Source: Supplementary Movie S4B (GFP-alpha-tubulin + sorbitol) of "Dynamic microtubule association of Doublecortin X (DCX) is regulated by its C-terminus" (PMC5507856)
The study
The authors use fluorescence recovery after photobleaching (FRAP) in living cultured cells to study how DCX, full-length or lacking its C-terminus, associates with microtubules, and how tubulin itself exchanges, under drugs or stress.

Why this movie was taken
It is the tubulin-only condition under hyperosmotic stress, for comparison with untreated cells and with stressed cells also expressing myc-DCX. COS-1 cells (monkey fibroblast-like, no endogenous DCX) express GFP-alpha-tubulin (green, labels tubulin) and were exposed to 0.5 M sorbitol for 1 h. Single-panel, single-channel live confocal imaging at 37 °C, 63x objective. By the methods, ten prebleach images were taken, a small region was bleached for 1 s at full laser power, then images were taken every 3 s for 60 s. The file has 60 frames, so how these map onto that timing is unsure; no clock, scale bar or bleach outline is visible in the first and last frames.

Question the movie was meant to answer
How does GFP-tubulin fluorescence in a small bleached area behave over time in cells under hyperosmotic stress?

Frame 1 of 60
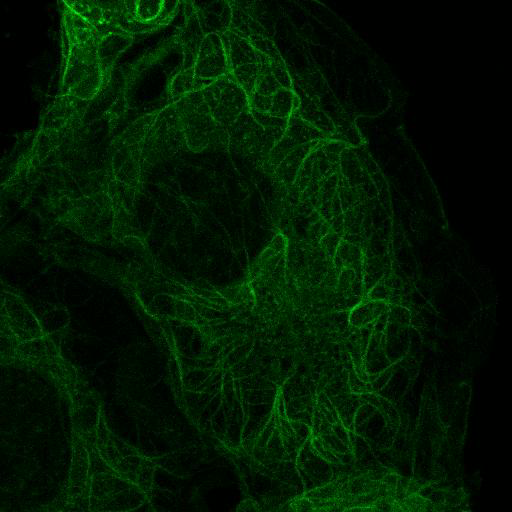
These COS-1 cells build their cytoskeleton from microtubules, hollow polymers of alpha/beta-tubulin that normally exchange subunits with a soluble pool, mainly by growth and shrinkage at their ends. GFP-alpha-tubulin enters both pools, so here it marks the filaments and also a diffuse, grainy haze of probably unpolymerised dimers and out-of-focus polymer between them. After an hour in 0.5 M sorbitol, water has been drawn out of the cells, concentrating the cytoplasm. In other cells, such crowding slows both microtubule growth and shrinkage.

The central cell still holds an extensive polymer network, so the stress has not dismantled it. Many microtubules curve, loop or gather into bundles, including a splayed tuft below the nucleus, rather than running straight to the periphery. Compression of a shrunken cell could buckle them, but without an unstressed view, ordinary curvature or tubulin overexpression could also contribute. The nucleus largely excludes tubulin, and the fine filaments crossing it probably pass above or below.

Bleaching will destroy GFP locally without removing tubulin. Diffusing dimers should refill their share quickly, while filaments regain signal only through turnover, or by unbleached polymer moving in. No bleached patch is identifiable yet, so this probably represents the prebleach state.

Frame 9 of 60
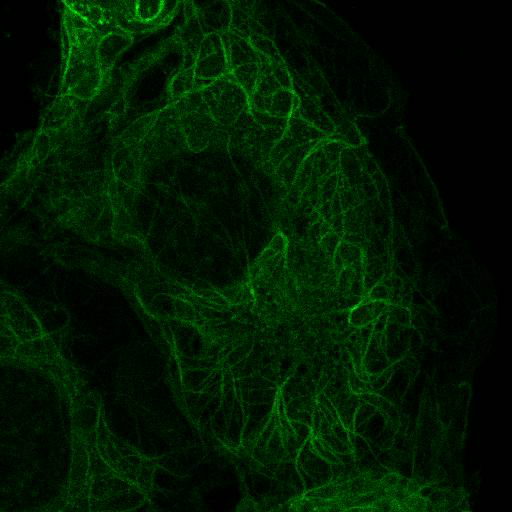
The stressed microtubule network barely changes over these frames. The loops beside the nucleus, the curved bundles toward the cell edge and the splayed tuft below the nucleus all keep their positions and shapes, with only slight shifts among the tuft's strands that are no larger than frame-to-frame noise. No filament can be followed clearly growing, shrinking or sliding. That fits polymer held in place by a crowded, shrunken cytoplasm. However, the time covered is uncertain, and in dense bundles the turnover of single microtubules would be hidden, so stable outlines do not prove that tubulin exchange has stopped.

Small dark pockets in the tubulin haze below the nucleus are probably vesicles or vacuoles that exclude tubulin; they were already present at the start.

No region has abruptly lost GFP signal, so the cell still appears to be in its prebleach state. This steady pattern gives the baseline for judging any later loss and recovery.

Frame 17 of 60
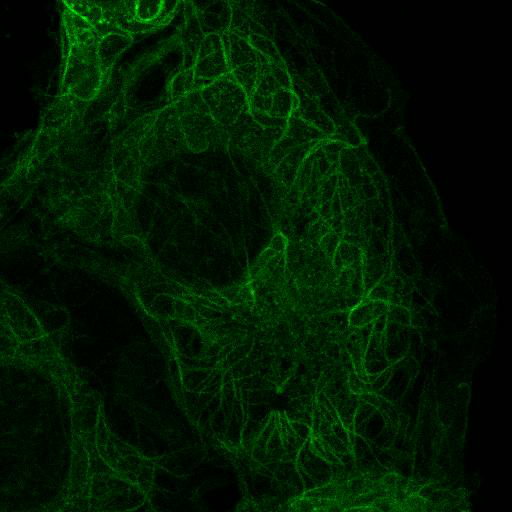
The laser has erased GFP from the narrow waist of the splayed tuft below the nucleus, and while the filaments there stay dark, the haze inside the patch is starting to refill. The waist is intact at frame 10 and dark at frame 11, matching the ten prebleach images in the methods. If frames are 3 s apart, roughly 18 s have passed.

The tubulin there is probably still present but dark: the bundle stops abruptly on both sides of the gap, and its bright ends neither retract nor advance. That argues against visible depolymerisation after laser cutting, and against unbleached polymer sliding in. No filament pattern returns inside, as expected if these microtubules exchange few subunits mid-lattice and few growing ends cross the patch.

Signal in the patch has risen from about 6% of its prebleach level to about 14%, without strands. Some GFP-tubulin is therefore moving in, but slowly: in sea urchin extracts tubulin diffuses at about 5 µm²/s (PMC2599886), fast enough to refill such a patch within seconds. Crowding may hinder it, or much of the haze may be unresolved polymer. The rest of the network holds its shape.

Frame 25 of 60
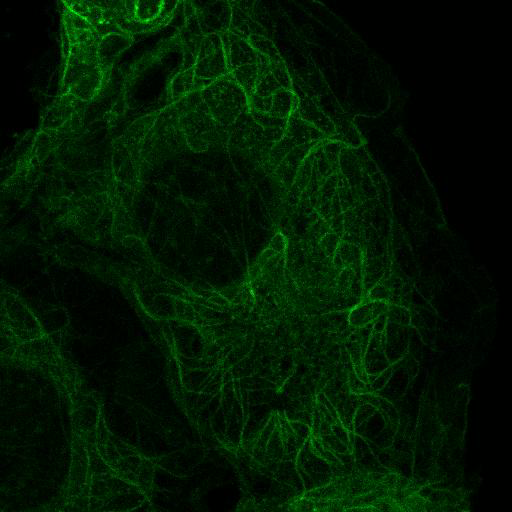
The bleached patch keeps filling with diffuse GFP-tubulin, while the microtubules that cross it still show almost no replacement of their dark subunits. About 14 frames after the bleach (some 40 s if frames are 3 s apart), the patch is back to about 20% of its prebleach signal, yet strands return at only a few percent of their former contrast. The bundle ends hold their positions, which further argues against sliding polymer or progressive depolymerisation from a laser cut.

The gap spans about an eighth of the nucleus, perhaps 2 µm. In unstressed kidney epithelial cells, plus ends grow about 10 µm per minute (PMC3610906) and could cross that distance within this time, so few ends are probably growing through here, or stress has slowed them. A single new microtubule could still be too dim to see.

The diffuse signal is higher at the patch's flanks than in its middle, as expected if tubulin enters from the sides. Ordinary free dimers should have levelled such a gradient within seconds, so this tubulin is probably strongly hindered, repeatedly binding, or part of faint polymer that moves slowly.

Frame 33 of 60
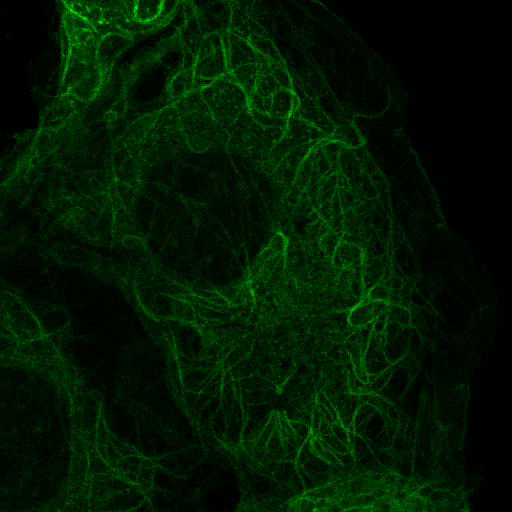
Diffuse tubulin continues to enter the bleached patch, but the microtubules through it still have almost no fluorescent subunits, about 22 frames after the bleach. The patch has reached roughly a quarter of its prebleach signal, while strand contrast inside it remains near 4%. The waist of the tuft is still a gap, with its fluorescent ends in the same places. The stub nearer the nucleus carries a faint second arm, a dim microtubule that already joined the waist before the bleach; its visibility varies between single frames, so it isn't evidence of growth. The larger loops and bundles hold their shape.

Reversible darkening of GFP is unlikely to explain most of the return, because immobile polymer would then brighten again in its original strand pattern. Two pools fit better: one that moves into the patch slowly, and a mostly immobile one in the bundle, consistent with stress-slowed end dynamics, though stable bundled microtubules could behave this way without stress.

At 3 s per frame, a 60 s recovery series would have ended near frame 31, yet the file continues. If its postbleach frames span 60 s, the interval is nearer 1.2 s and only about 26 s have passed.

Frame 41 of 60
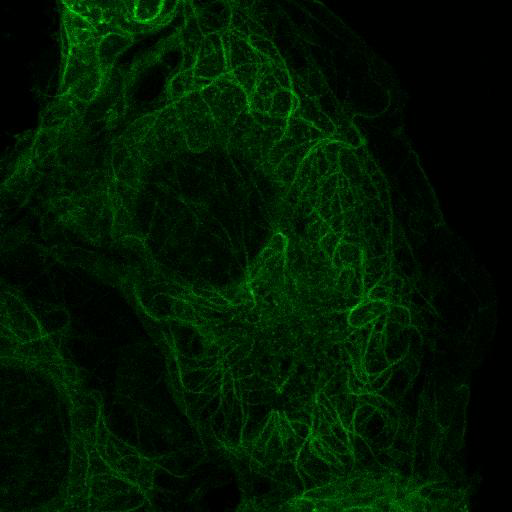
The bleached bundle still shows no clear exchange of its dark tubulin, now about 30 frames after the bleach (roughly 36 to 90 s, depending on the frame interval), although the diffuse signal around it has recovered much further. The gap between the fluorescent ends has neither shifted nor narrowed. The filaments therefore show no detectable sliding or treadmilling through this spot, and no run of new growing ends has filled it with GFP-tubulin.

The patch as a whole is at about 27% of its prebleach level and now brightens only slowly. The middle remains slightly darker than the flanks, so the inflow has not quite evened out.

Unbleached loops and bundles elsewhere have faded by only about a tenth, too little to hide a large recovery of the filaments. Most tubulin in this bundle therefore behaves as immobile over this period. In the companion movie without sorbitol, the network rearranges substantially and a bleached patch returns from about half to nearly 80% of its prebleach signal. That comparison favours an effect of stress, but it is one cell at a different zoom, with a perinuclear patch that has no comparable bundle.

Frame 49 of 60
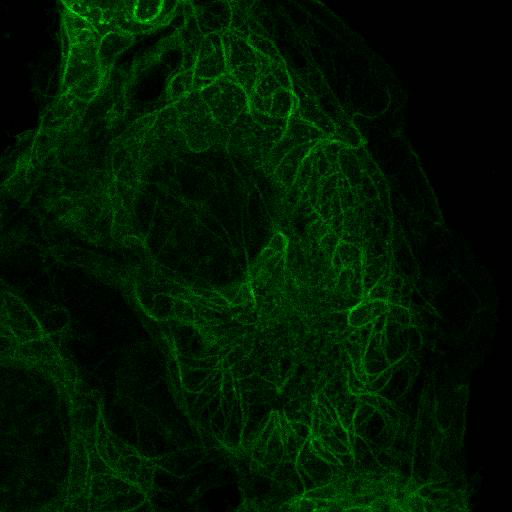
The microtubules running through the bleached waist still keep their dark subunits, now about 38 frames after the bleach (roughly 45 to 115 s, depending on the frame interval). The gap between strands has the same width and position, and strand contrast inside it has stopped rising at a few percent, while the diffuse signal has nearly levelled off at about 28% of the prebleach total.

The splayed strands beyond the gap add to this. If the plus ends lie outward, as is typical in fibroblast-like cells, a microtubule could replace its bleached stretch by shrinking back through the gap and regrowing with fluorescent tubulin. That would first erase its outer strand, yet the tuft's main strands all persist. Few of them have probably gone through such a cycle, which fits suppressed end dynamics or stabilisation by bundling, though single microtubules within a strand could turn over unseen.

The network isn't completely frozen. Just below the nucleus a faint curved strand becomes clearer, by growth, bending or entry into focus, and one thin margin of the cell has drawn inward slightly since the bleach. The faint second arm at the inner stub stays in place and does not extend into the gap.

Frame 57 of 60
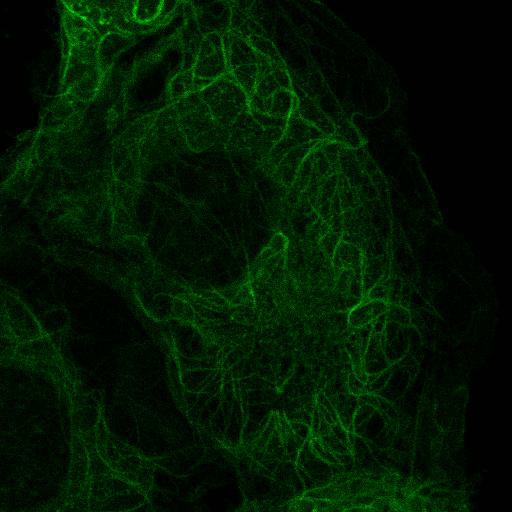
The microtubules across the bleached waist remain largely unexchanged, now about 46 frames after the bleach (roughly 55 to 140 s) and close to the end of the series. The inner stub and the tops of the splayed strands still face each other across an equally wide gap, which now contains a pale, structureless haze at about 30% of the prebleach signal. The surrounding loops hold their shape.

COS-1 cells lack endogenous DCX, so this low exchange cannot depend on it; stress, bundling or other microtubule-associated proteins such as MAP4 are possible causes. It also leaves little room for DCX to slow tubulin exchange further: an added stabilising effect in stressed cells could be hard to detect, whereas faster exchange would stand out. In the companion movie of a stressed cell with full-length myc-DCX, a bleached thick bundle likewise recovers little, from about 20% to 34% of its prebleach signal, and its gap stays open. One cell each cannot exclude a modest difference.

The faint curved strand below the nucleus remains visible, so some filaments can still move, grow or enter the focal plane. No strand has done so across the gap.

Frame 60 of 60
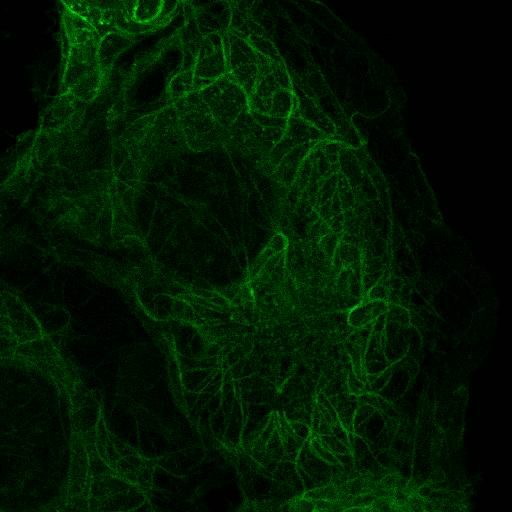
The bleached microtubules end the series without visibly replacing their dark tubulin, about 49 frames after the bleach (roughly 60 to 145 s), but diffuse tubulin has largely refilled the space between them. The inner stub and the splayed strands still face each other across a gap in the bundle, and the surrounding loops and bundles keep their places, so neither sliding nor new growth has carried GFP-tubulin across.

The patch has climbed from about 6% to about 30% of its prebleach signal, with half of that rise taking about 13 frames (roughly 15 to 40 s). Its haze now nearly matches the dimmer flank and remains darker than the brighter one. Such a return is far slower than free dimers would give, so the mobile tubulin is probably strongly hindered, binds repeatedly, or sits partly in slowly moving out-of-focus polymer.

The steady ends count against laser cutting only if these microtubules can still depolymerise, and stress may have suppressed that too. A GFP signal alone cannot distinguish dark polymer from missing polymer.

The simplest reading is a large immobile population in the bundle without DCX, plus a smaller, slowly mobile pool. The livelier network in the companion movie without sorbitol suggests that stress contributes.

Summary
COS-1 microtubules normally exchange alpha/beta-tubulin with a soluble pool, mainly by growth and shrinkage at their ends. GFP-alpha-tubulin enters both pools, so bleaching a patch tests whether dark subunits are replaced. After 1 h in 0.5 M sorbitol, these cells still hold an extensive network of loops, curved bundles and a splayed tuft below the nucleus. Through frame 10 the network barely changes. By frame 11 the laser has removed GFP signal from the tuft's waist, leaving a sharp gap roughly 2 µm long (estimated without a scale bar). From then to frame 60, about 60 to 145 s depending on the frame interval, two things happen. Diffuse signal slowly re-enters the patch, from about 6% to about 30% of its prebleach level, half of it within about 13 frames. The filaments themselves regain only a few percent of their contrast, and the bundle ends on both sides keep their places, so no sliding, regrowth or progressive shrinkage is detectable. Most tubulin in this bundle therefore appears immobile over this period, probably because few ends turn over here, whether through crowding, bundling or other microtubule-associated proteins, while a smaller pool moves slowly. In other work, strong osmotic shock can halt microtubule dynamics (PMC10027447).

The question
In this stressed cell, GFP-tubulin fluorescence drops abruptly between frames 10 and 11, then recovers slowly and only partly, to about 30% of its prebleach level. Frames 17, 33, 49 and 60 show the haze inside the gap brightening step by step while the strands stay missing. The movie answers the question clearly for this bundle, but only partly overall: it is one region in one cell, the timing is uncertain, and a very fast recovery before frame 11 would be missed. In the companion cell without sorbitol, the patch returns from about half to nearly 80% and the network rearranges, which suggests that stress slows exchange. In a stressed companion cell with full-length myc-DCX, recovery is similarly small, about 20% to 34%. These are single cells with different zooms or structures under the bleach, so cause and size of effect need the pooled curves.

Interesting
1. The bundle ends beside the gap stay put. The polymer there is probably intact but dark, though cut microtubules stabilised by stress would look the same (moderate confidence). Fixing immediately after bleaching and immunostaining tubulin would show whether filaments cross the gap.

2. The haze refills over tens of frames, with the flanks ahead of the middle, far more slowly than tubulin diffusing at about 5 µm²/s, as in sea urchin extracts (PMC2599886), would allow. The mobile pool may be hindered by crowding, bind repeatedly, or include out-of-focus polymer (the slow rise is high confidence, its cause low). Reversible GFP darkening is an unlikely main cause, since the strand pattern does not return with it. Faster imaging of a bleached haze-only region, with z-stacks and with or without nocodazole to depolymerise microtubules, would separate the pools.

3. Many microtubules loop or bundle, yet almost all hold their shape throughout, apart from a faint curved strand that becomes clearer below the nucleus and a slight inward shift of one thin cell margin. The unstressed companion cell instead has a more radial, changing array. Cell shrinkage may have buckled the stressed microtubules, or they may be a long-lived, perhaps acetylated, population (low confidence, because these are different cells). Imaging the same cell before sorbitol, during it and after washout, then staining acetylated tubulin, would distinguish these.

